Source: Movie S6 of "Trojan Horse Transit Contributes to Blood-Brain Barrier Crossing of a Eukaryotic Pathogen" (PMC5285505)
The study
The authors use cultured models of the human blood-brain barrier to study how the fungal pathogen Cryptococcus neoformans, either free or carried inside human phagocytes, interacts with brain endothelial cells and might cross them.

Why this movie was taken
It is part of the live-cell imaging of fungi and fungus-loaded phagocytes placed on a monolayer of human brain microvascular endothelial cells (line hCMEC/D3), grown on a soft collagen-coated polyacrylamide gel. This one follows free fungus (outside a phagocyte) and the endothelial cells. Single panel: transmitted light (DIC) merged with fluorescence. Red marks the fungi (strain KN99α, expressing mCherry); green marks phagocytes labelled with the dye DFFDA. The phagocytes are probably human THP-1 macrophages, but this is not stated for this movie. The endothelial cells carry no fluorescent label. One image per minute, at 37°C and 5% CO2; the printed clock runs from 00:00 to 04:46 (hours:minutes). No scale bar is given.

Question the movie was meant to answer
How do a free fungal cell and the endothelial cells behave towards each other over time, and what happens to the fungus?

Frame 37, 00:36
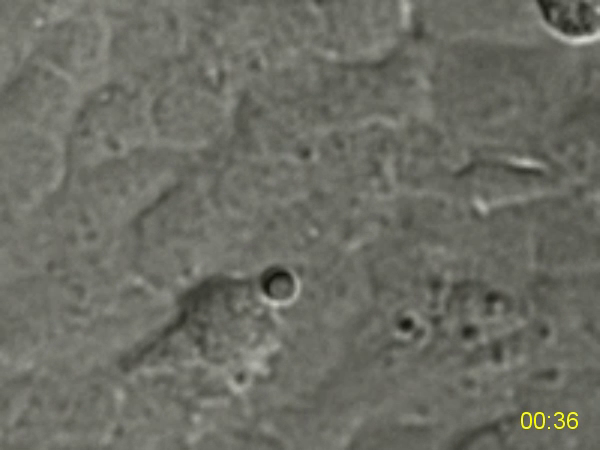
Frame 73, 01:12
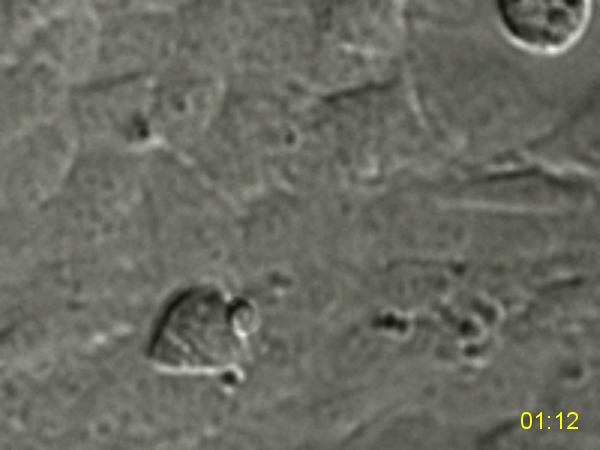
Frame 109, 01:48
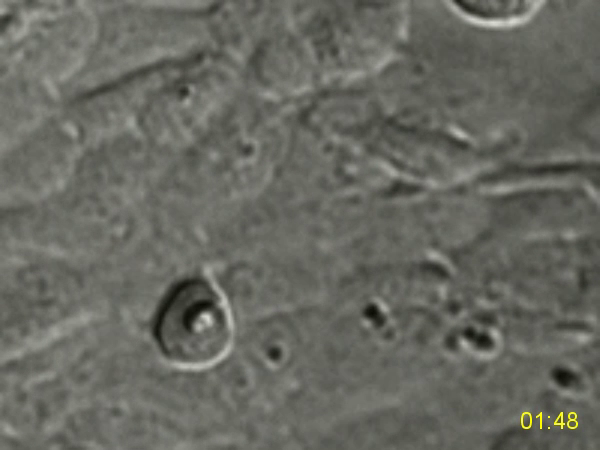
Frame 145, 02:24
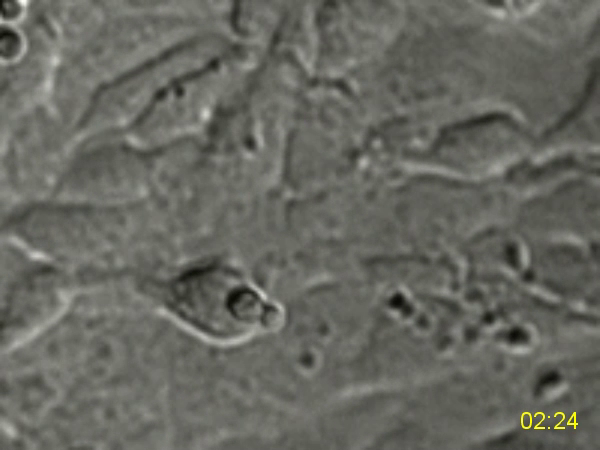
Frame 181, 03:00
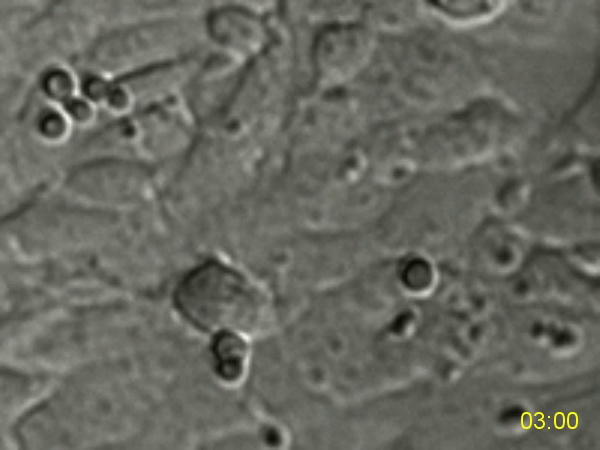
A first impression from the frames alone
Yeast crosses the host to the far side and back while its optical appearance stays changed. Seen: the yeast enters the host's outline, passes to the opposite margin by about 01:36-01:38, then returns to the first side by about 01:54. The first leg runs against the direction in which free yeasts drift, so fluid alone is a poor explanation. From about 01:10-01:13 the yeast loses the dark-body, pale-rim look of a free yeast. It shows a bright centre in a dark arc, with a wider concentric contour around 01:21-01:29. Known: cortical flow can carry bound particles, and engulfed yeasts can be moved by the cytoskeleton or expelled. Inference: this could be uptake, transport and re-exposure, or a lap over the dome on flowing cortex. The wider contour could be a loose vacuole, but also the host nucleus or an optical edge. This is the movie's key ambiguous event, and reversible handling of a free yeast by an apparent brain endothelial cell would matter.

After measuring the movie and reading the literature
Fungal cell crosses a brain cell and returns
In one filmed event, a yeast caught by a rounded-up cell in a layer of brain-vessel cells moved across it, bulged out on the far side and came back within about 40 minutes, but the movie cannot show whether it travelled inside the cell or over its top.

This report rests on one yeast, one host cell and one movie, and the decisive test, whether the yeast was inside, cannot be run: the methods describe one DIC plane per minute with no membrane or outside-only label.

What is seen is clear. A dark-centred yeast drifting rightward stuck to a cell that was pulling in its edges and rounding up. From frame 70 it moved leftward across that cell. By frames 97-98 (01:36-01:37) it stood almost entirely outside the left margin, bulged there for several minutes, and was back at the right margin by frames 110-112. The legs are 102 and 86 pixels, about three yeast diameters each, whereas the surrounding field moved only 4-11 pixels. The first leg ran against the travel of free yeasts. The first reader's observation holds.

The optical change is real but reversible. Core contrast rises from about +2 to +77 over the host, is +42 on the far side, and fades to +19 after frame 136. It does not prove uptake: one extracellular yeast measured in Movie S3 has the same bright core in a dark arc, and the paper relates refractility to position above or below the endothelium. Yet S3 has other focus and display settings, engulfed yeasts there look bright too, and none of the free yeasts printed from this movie had a bright core. The test is therefore suggestive, not decisive.

The authors state that the yeast was engulfed, budded inside and left without lysis. The rim closing behind the yeast, the smooth far-side contour and the rim around the later bud agree. The near-free sphere at frames 97-98, and a first bud poking beyond the outline at frames 111-118, do not. I lean narrowly to a surface-bound or partly cupped yeast riding over the dome (about 45%) over full engulfment with internal travel (about 42%). What drove it is untested. The host shows no green above background; endothelial identity is inferred.

The paper reports the larger event; the passages read do not mention the crossing and return, and Figs 5, 6 and S2 do not show it. Two-way phagosome motion is known in macrophages, though large phagosomes go mostly to the nucleus. No sampled frames of five other movies repeat it. What remains new is one ambiguous round trip, worth repeating with an outside-only label and z-stacks.

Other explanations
1) Fully engulfed, moved inside the host to the far margin, bulging there, carried back, later released (the authors' view plus the round trip): about 42%, so hardly behind the leading reading. For: rim closing behind the yeast, smooth bulge at f99-104, the core brightest within the outline, the caption, and Fig. S2C, where TEM shows an internalised yeast distorting thin endothelium. Yeasts inside a phagocyte in S3 change bearing widely (several yeasts share that cell, so weak). Against: near-free sphere at f97-98, bud beyond the outline, no persuasive vacuole.
2) Two uptake episodes with true re-exposure at f97-98: about 8%. For: the near-complete sphere. Against: no membrane evidence, and it needs re-uptake within 2 min.
3) Fluid or stage drift alone: under 2%. Field drift is about a tenth of the motion and the outward leg is against flow.
4) Whole-field focus change as the cause of the optical change: about 3%. Sharpness, sampled every 8 frames, is steady across f65-113 (4.4-4.9). It cannot explain the movement.
The wide contour at f82-90 could be the nucleus, a vacuole or an optical ring; untested.

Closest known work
NEAREST, opened: PMC5285505 (source). Same event, called engulfment, budding and non-lytic exit. Left as new: only the crossing to the far margin and the return, n = 1.
Nearest outside the source, passages opened: PMC5719076. In macrophages, 1 µm phagosomes move both ways while 3 µm ones go persistently to the nucleus. Back-and-forth phagosome motion is known; a whole yeast reversing in another cell type would go against that size trend, if it was inside.
PMC3328471 (passages opened): uptake of C. neoformans by bEnd3 and hCMEC/D3, inside/outside separated by staining at fixed times; no live path of one yeast in the passages read.
PMC6734394 (passages opened): non-lytic exit filmed from neutrophils in a brain-vessel setting; no round trip in the passages read.
PMC5299216 (abstract only): beads bound to a lamellipodium surface are carried by actin flow.
PMC12849310 (abstract only): in detached Dictyostelium, surface particles did not move with cortical flow; this counts against the cortical-flow version of my reading.
PMC1976318 and PMC9302974 (abstracts only): exit and re-uptake between macrophages.

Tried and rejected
Drift, spliced or repeated frames and a global focus jump as the cause of the movement: rejected.
Bright centre as proof of uptake: rejected on one measured extracellular S3 yeast, with different focus and display scaling.
Free yeasts in S6 as focus references: 91 detections in other frames, those printed all with core at or below 0. This is against the focus reading at face value, but the detector favours dark centres and picks up debris and cell edges, so it is not decisive.
Red signal as an inside/outside cue: none displayed in the sampled frames from f9 to f183.
Yeast motion inside phagocytes of S2/S3 as a control for internal travel: S3 bearing varies, but several yeasts share the cell and late S3 offsets above 1 radius suggest mask failure; S2 offsets sit near 1 radius for most of the movie; not decisive.
Five searches for live endothelial uptake, exit or surface transport of yeasts showed no filmed round trip in titles and openings.

